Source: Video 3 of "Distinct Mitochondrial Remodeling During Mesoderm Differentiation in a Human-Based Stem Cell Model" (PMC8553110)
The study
The authors differentiate human pluripotent stem cells along the mesoderm lineage towards cardiomyocytes, using a timed Wnt activator (CHIR99021) and then a Wnt inhibitor (IWP2), and examine mitochondria and metabolism at several stages.

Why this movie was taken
It accompanies the Seahorse XFe96 measurements of oxygen consumption and acidification. It shows living cells derived from the human embryonic stem cell line 429, at the last stage studied (S5, days 12-15), as a monolayer in the Seahorse plate. Cultures at this stage can contain both cardiomyocytes and other cells. The image is transmitted light in greyscale, with no fluorescent marker to tell cell types apart. There is a single panel with black borders; the first and last frames show different fields of view. Drug treatment during filming, frame interval, playback speed and scale are not stated; no clock or scale bar is visible in those frames.

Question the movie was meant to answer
What do the differentiated cells look like in the assay plate, and what activity, if any, do they show there?

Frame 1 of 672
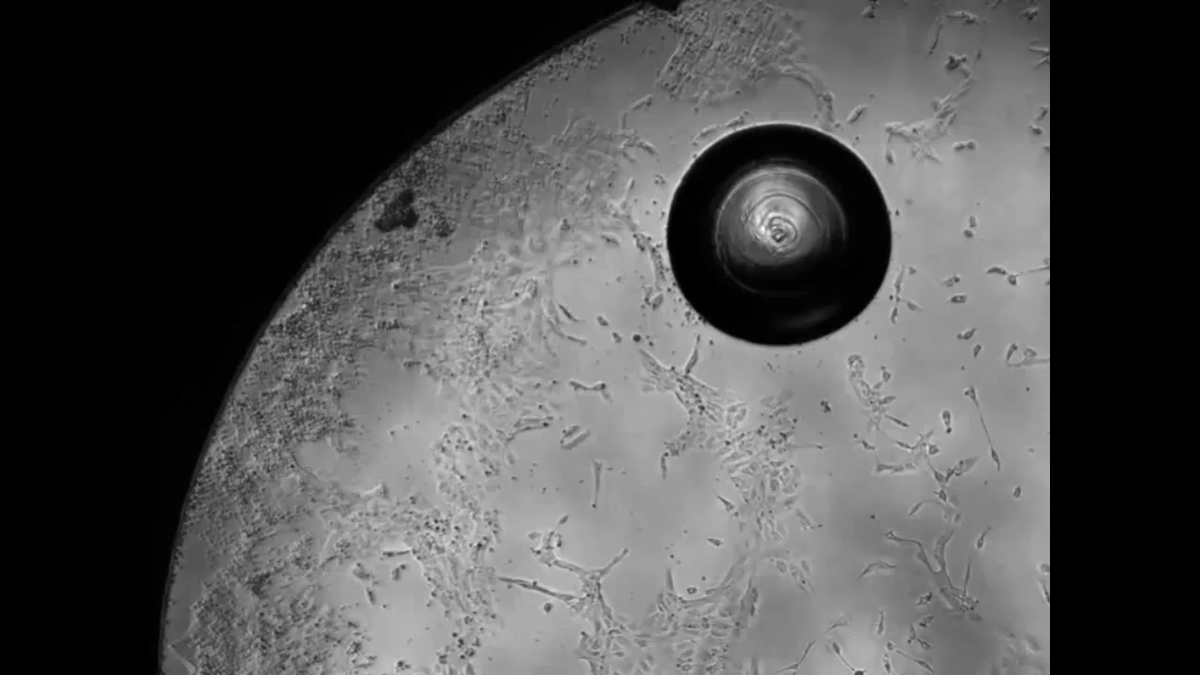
These cells come from human embryonic stem cells taken through mesoderm, with Wnt signalling first activated by CHIR99021 and then blocked by IWP2, which favours cardiac fate. In other work, cardiomyocytes of this age often beat spontaneously: membrane depolarisation admits calcium, the sarcoplasmic reticulum releases more, and sarcomeres shorten until calcium is pumped away. Gap junctions spread the impulse between touching cells. Both the myosin motors and the ion pumps consume ATP, so beating would add to the respiration and acidification that Seahorse measures. The movie can test whether these cells are still mechanically active in the assay well.

The cells have attached but cover the well unevenly. They crowd against the curved wall in a granular layer, with one dense clump that may be a thick aggregate or dead material, and give way inward to looser sheets, bare substrate and scattered cells. Many of these are spindle-shaped or branched and touch in short chains, so they are spread and adherent. They could be cardiomyocytes or stromal-like cells; shape alone cannot decide. The crowded rim and the connected strands offer the contacts needed for coordinated contraction, whereas isolated cells would have to beat independently. A single frame cannot show whether any cell is contracting.

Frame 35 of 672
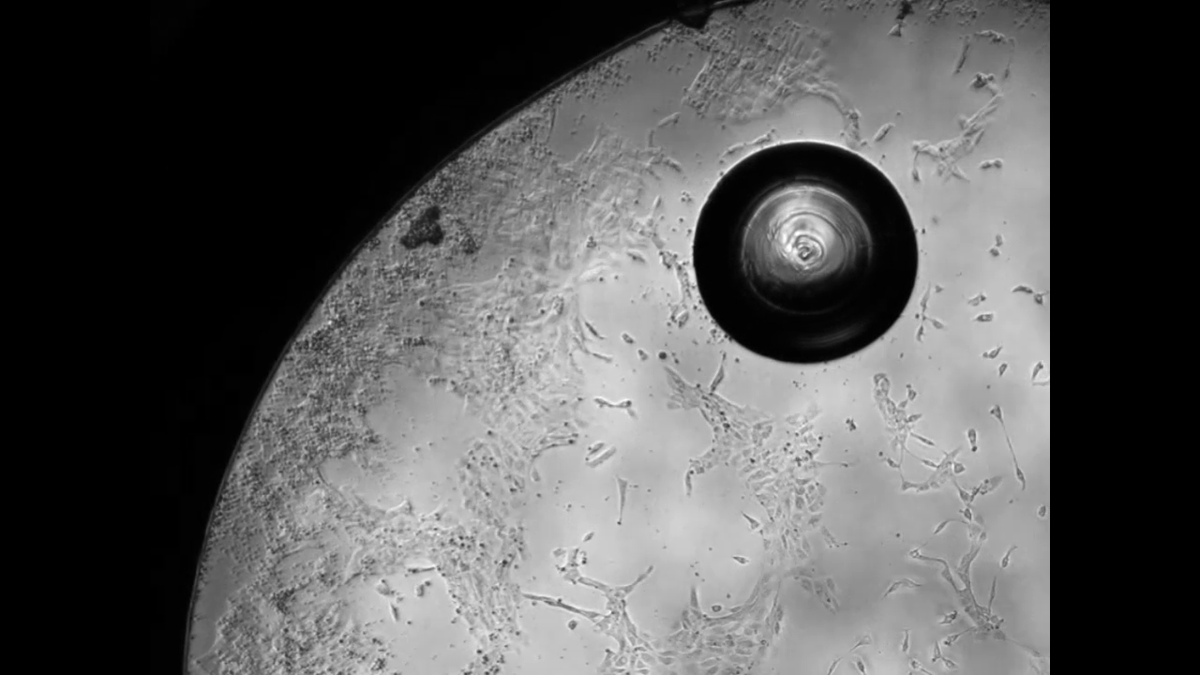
The cells show no resolvable contraction or migration over this interval. The whole field slides one way and then partly back, but the well wall, the dense clump and every cell move together, so this is the plate being repositioned rather than tissue shortening. Active contraction would instead draw cells towards one another or against these fixed landmarks. The spindle cells, the branched chains and the sheet edges keep their shapes and spacing, which suggests stable attachment over this short stretch.

That does not show the cells are quiescent: a beat is brief, and the small shortening of a thin adherent cell could be hidden by this movement or fall between the moments compared. The large round body also keeps its place among the cells. It is probably one of the moulded stops on which the Seahorse sensor rests to enclose a small volume above the monolayer, though a trapped bubble is possible.

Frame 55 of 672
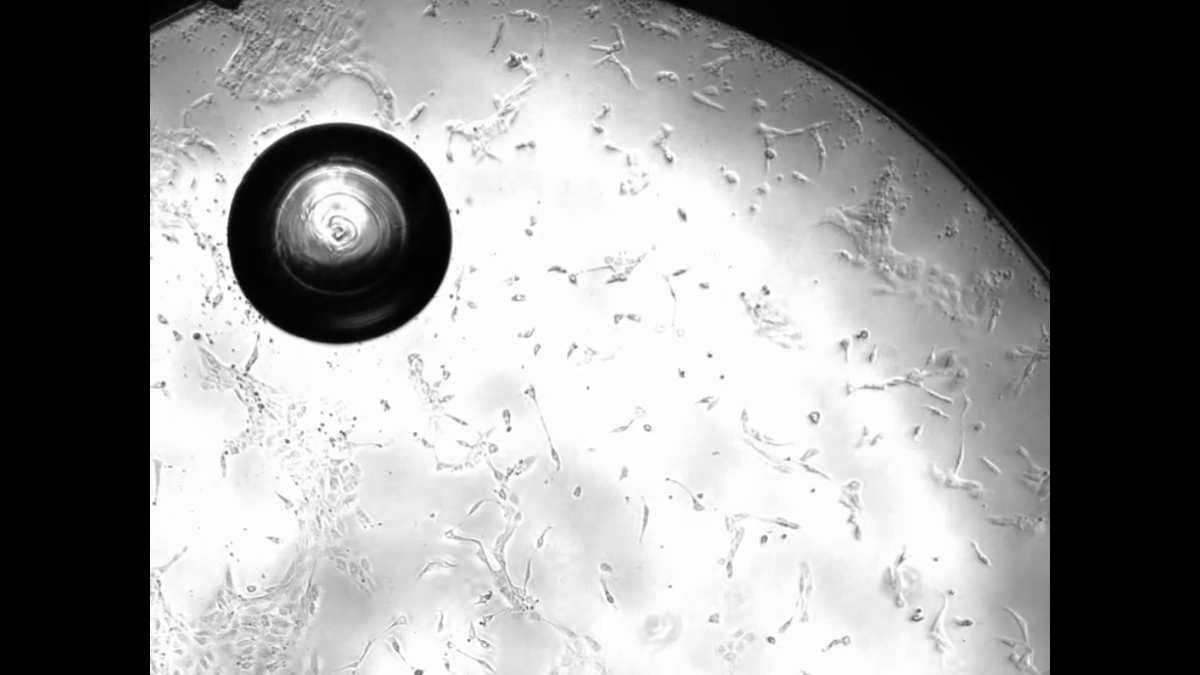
The cells themselves show no resolvable contraction or migration. The plate has been moved to bring the opposite side of the well into view, and familiar landmarks, such as the sheet above the round body and the long bipolar cell beside the short chain, keep their shapes and spacing throughout. Even once the field nearly settles, no strand visibly shortens, although brief or small beats could still be missed.

The newly exposed area shows how patchy the culture is. Most cells here are single, bipolar or branched, joined at most in short strands, with only a small cohesive patch near the far wall; overexposure may hide the thinnest cells. Any cardiomyocytes among them would have few partners for gap-junction coupling, so a beat could not spread across these gaps by direct contact. This unevenness probably reflects local differences in seeding, attachment or survival. Because Seahorse pools the whole well, the crowded rim could contribute disproportionately to its oxygen consumption and acidification.

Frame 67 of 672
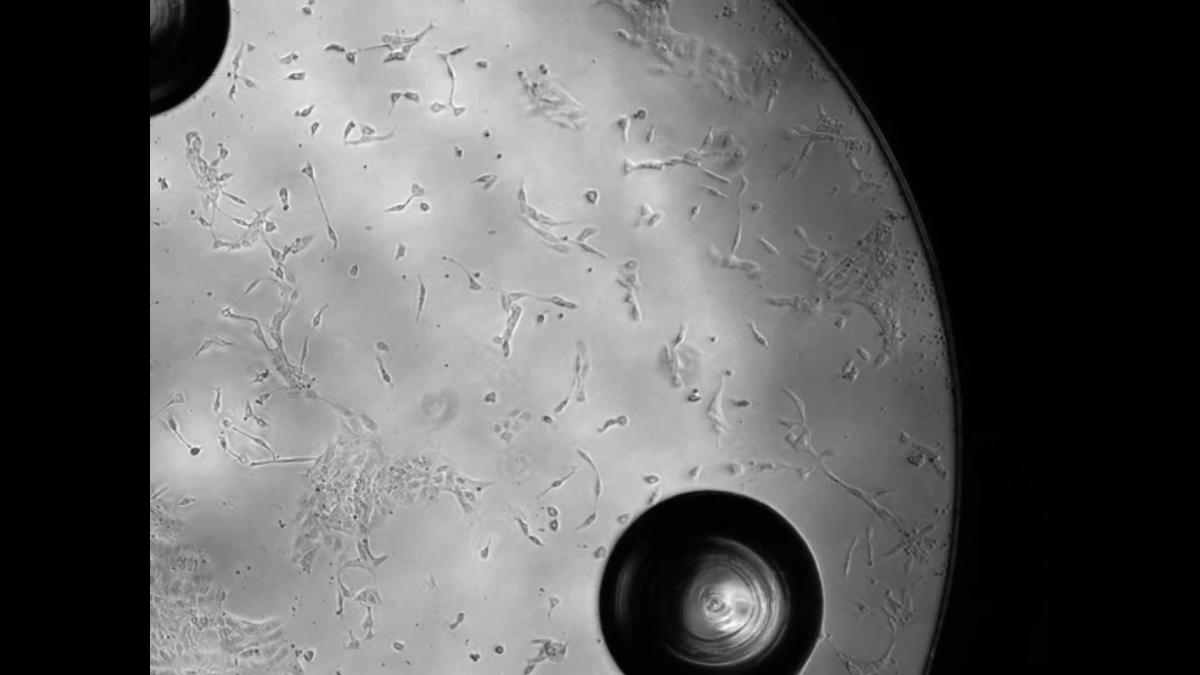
The cells still show no resolvable beating or migration. Once the plate nearly stops moving, the long bipolar cell, the branched strand below it and the neighbouring islands keep their shapes and spacing, with no shortening of one cell against another. Any cardiomyocytes here are either not contracting in this short stretch or doing so too briefly or weakly to see.

Dimmer exposure now reveals slender processes linking some cells. These were washed out before rather than newly grown, and the wide gaps between cells prove to be real. The culture is therefore a patchwork: besides the rim, cohesive islands of closely packed cells lie within the well, so I would not credit the rim alone with most of the respiration. These islands are the likelier places for gap-junction-coupled beating, although tight packing does not identify cardiomyocytes.

A second round body of matching size, fixed among the cells, makes moulded stops more likely than bubbles.

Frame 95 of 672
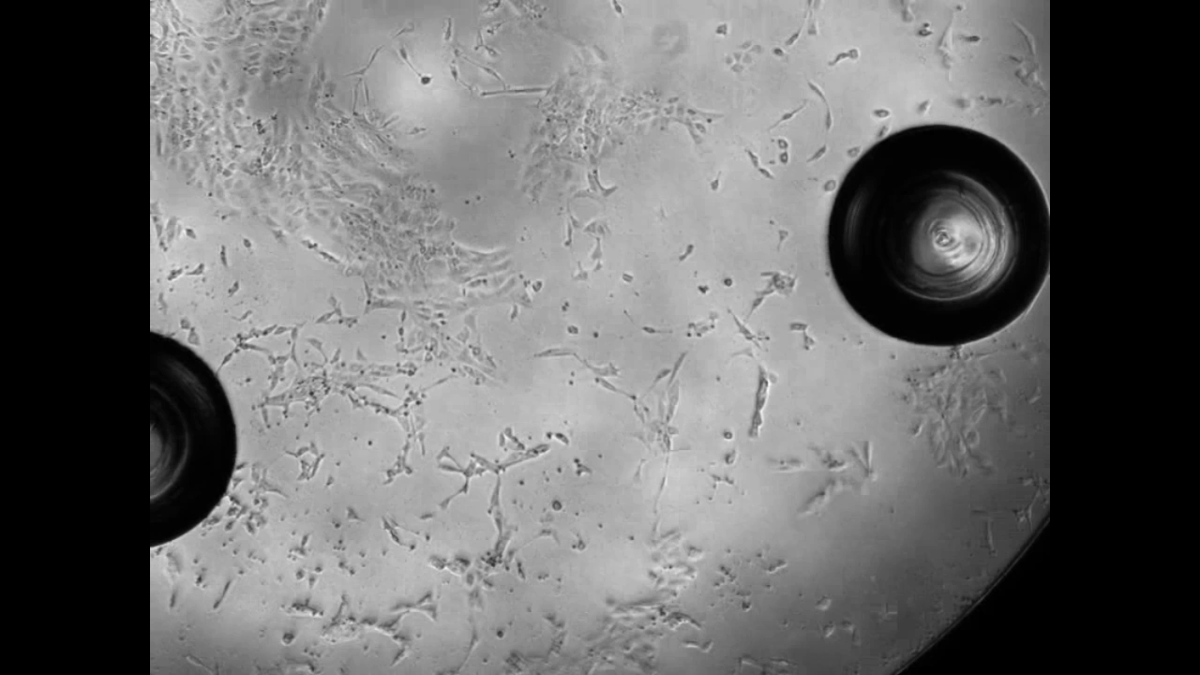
The cells in the well's interior form a large cohesive sheet, the best candidate so far for coupled beating, yet it shows no resolvable contraction. After the plate is repositioned and comes nearly to rest, the sheet edge, the branching network beyond it and the compact patch beside the stop keep their shapes and spacing. This is a stronger test than the earlier moving views, but a brief twitch could still be missed.

Many of the sheet's cells are elongated and share a curving local orientation, probably through contact guidance between neighbours. Cardiomyocytes and stromal cells can both align this way, so it does not settle identity. Beyond the sheet the cells thin into chains and small clusters.

A third stop appears, roughly equidistant from the other two, which fits the Seahorse well's design and makes bubbles unlikely. The sheet lies largely between the three, where it could contribute substantially to the measured respiration whether or not it beats.

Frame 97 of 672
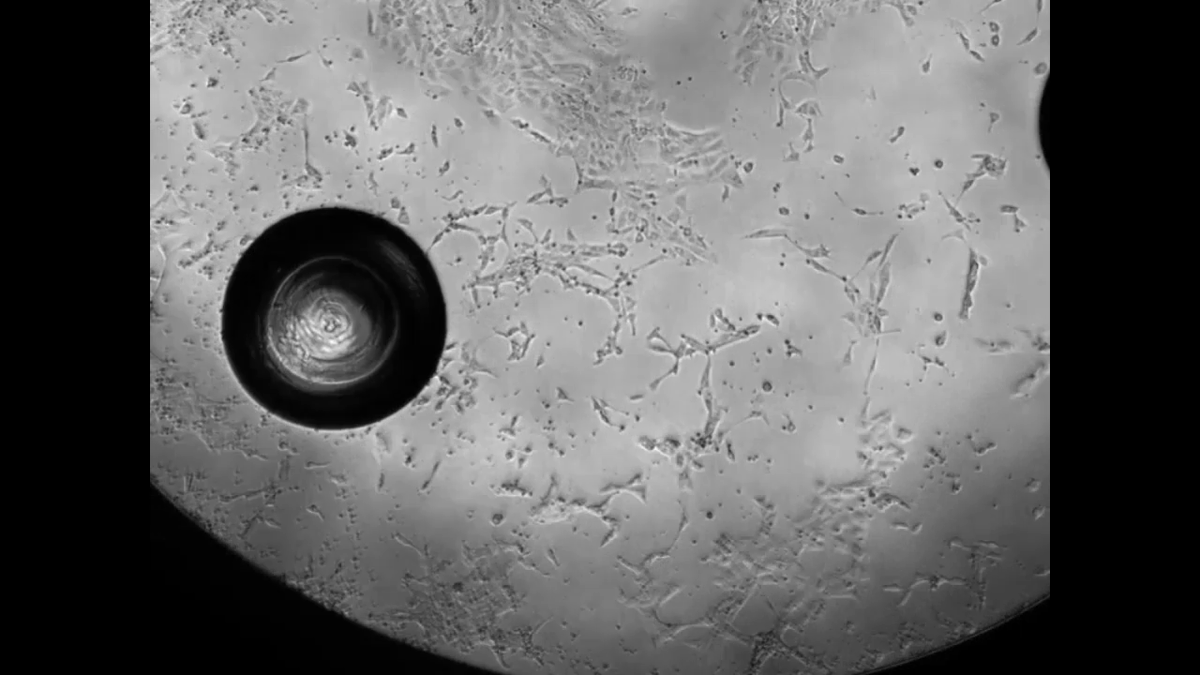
The cells again show no resolvable contraction. The plate is moved in one abrupt step, and the stop, the branching network beside it and the Y-shaped chain farther into the well all shift together, with spacing unchanged. An interval this short and dominated by a jump is a weak test for beating, and it cannot reveal slow migration.

The newly exposed margin shows that the crowding at the wall is itself patchy: granular layers and cohesive clusters alternate with thinly settled stretches, so the earlier "crowded rim" should not be read as a continuous ring. Coupling along the wall would therefore probably be interrupted by these gaps.

Around the stop and towards the wall, spread cells are interspersed with many small, compact bodies. Some may be rounded, poorly attached or dying cells, perhaps from replating, but without a viability marker they could equally be debris. Any that are dead would add little to respiration.

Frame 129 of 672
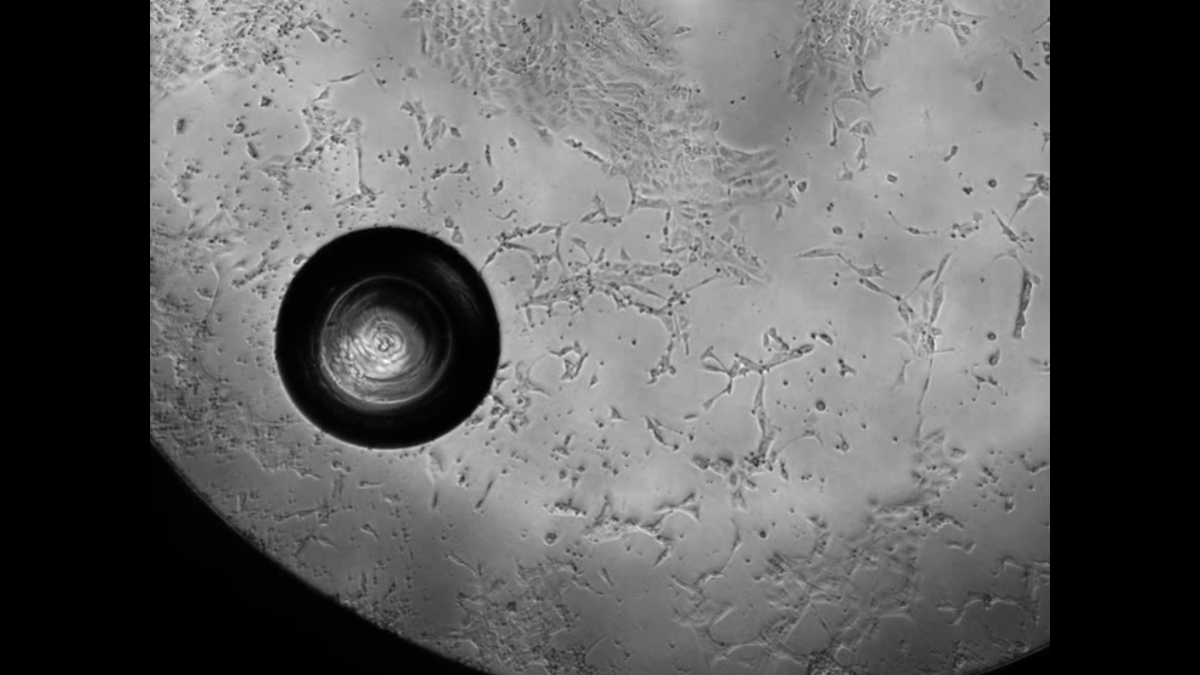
The cells of the cohesive sheet probably relax from a contraction here, the first sign of beating. While the plate is nearly at rest early in the interval, neighbouring parts of the sheet shift together by well under a cell width within about ten frames, in different directions from place to place, and then hold. A plate movement would carry everything one way, and migration would be far slower. In cardiomyocytes such recoil follows when calcium is pumped back into the sarcoplasmic reticulum and cross-bridges detach. One relaxation does not show a rhythm, and a later change of focus hides whether another beat follows.

Near the wall, some connected cells frame bare gaps with smooth, inward-curving edges. In other adherent cultures, such edges form when steady actomyosin tension pulls between anchored points, so these strands are probably under tonic tension, though spreading around gaps could look similar.

Contraction would be only part of the ATP demand, because ion pumping, protein synthesis and mitochondrial proton leak continue between beats. Oxygen consumption in this well therefore cannot by itself be read as contractile work.

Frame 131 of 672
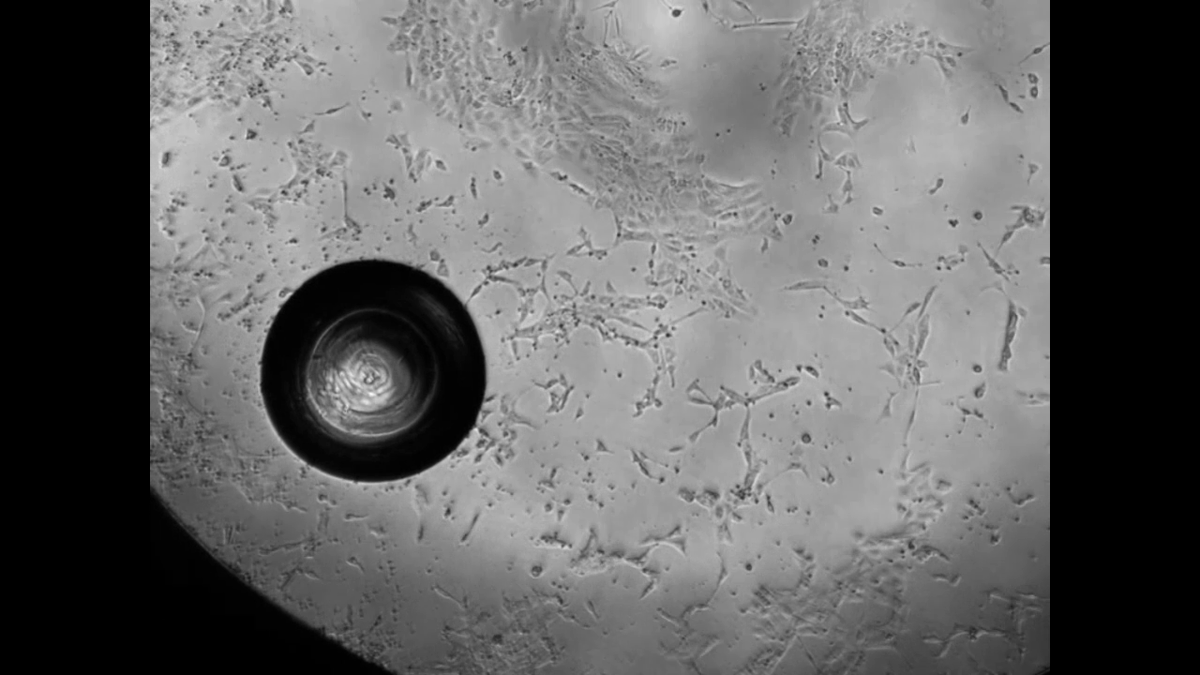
The cells show no visible response here. The plate has been nudged again, and the sheet, the branching network, the Y-shaped chain and the stop all shift together with their spacing kept. Two frames dominated by a jump are too few to test for beating.

The jolt does say something about attachment. The small round bodies scattered between the spread cells keep their places relative to their neighbours, so they are resting on or stuck to the substrate rather than floating freely. This slightly weakens my earlier suggestion that some are poorly attached, but it does not show they are alive, because dead cells and debris can also stick.

The newly exposed part of the sheet curves around a sparsely populated space, and a long, straight process lies between it and the compact patch beyond. Such a process could link the two islands, but whether it touches both, or carries any electrical coupling, cannot be seen.

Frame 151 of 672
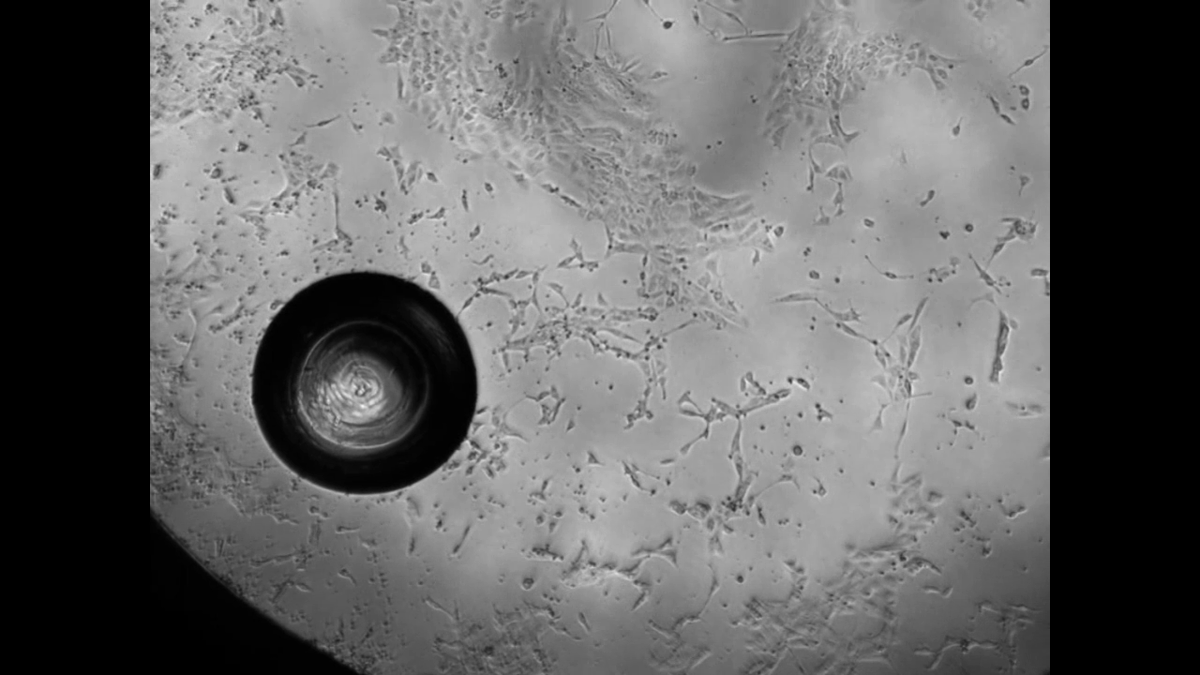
Part of the large sheet probably beats here. Once the plate has almost settled, groups of its cells are displaced together towards and away from one another, most strongly about a third to two-thirds of the way through, and most of that displacement is lost by the time the plate begins to move again. The pattern varies across the sheet in size and direction, as expected when sarcomeres shorten in some cells and drag their neighbours, while the branching network and Y-shaped chain show much less.

The compact patch across the bare space behaves differently: it starts in a displaced state and settles back as the sheet contracts, so the two islands are probably not contracting at the same moment. Either the patch fires first and the sheet follows, or each has its own pacemaker. In cardiomyocytes gap junctions would carry the impulse between touching cells, but no continuous cellular bridge between the islands is clear.

The movements are far smaller than a cell width and the plate still creeps slightly, so this is likely rather than certain. Together with the earlier relaxation, it favours spontaneously active cardiomyocytes within the sheet. Drifting shading over the sheet would change its contrast without displacing its cells.

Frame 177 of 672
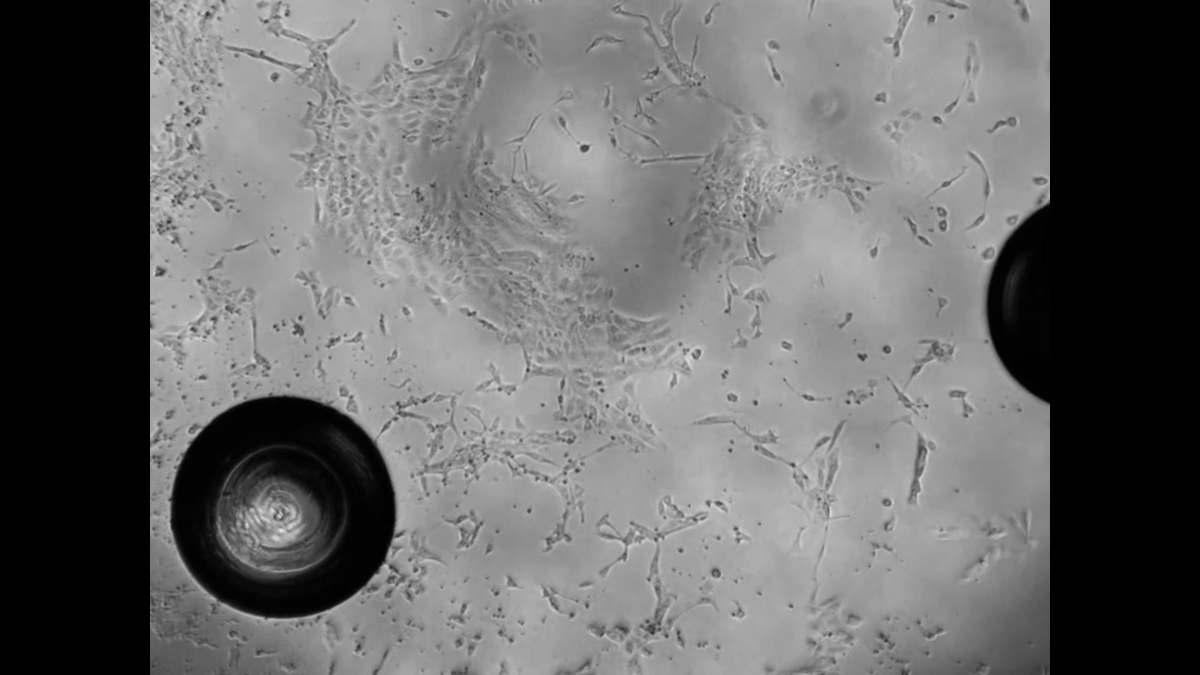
The compact patch across the bare space contracts by the end of this interval, its cells displaced together while the large sheet has not yet followed. That again puts the patch ahead of the sheet. No beat is resolvable in either island during the short rest between plate movements, but such a rest could fall between beats.

More of the large sheet is now exposed, and it forms an arc around a nearly bare central space holding only a few thin, branched cells. Uneven settling at seeding could produce this, as could later detachment or retraction, but neither is seen happening. Within the arc, many outer cells are polygonal and packed like paving, while inner cells are more elongated and aligned. That could reflect mixed cell types or simply different local crowding and tension.

The long straight process now appears to extend from the compact patch towards small cells in the gap, stopping short of the sheet, so my earlier suggestion that it might link the two islands is weaker. Any electrical coupling between them would need another route, and none is clear here, so separate pacemakers are a real possibility.

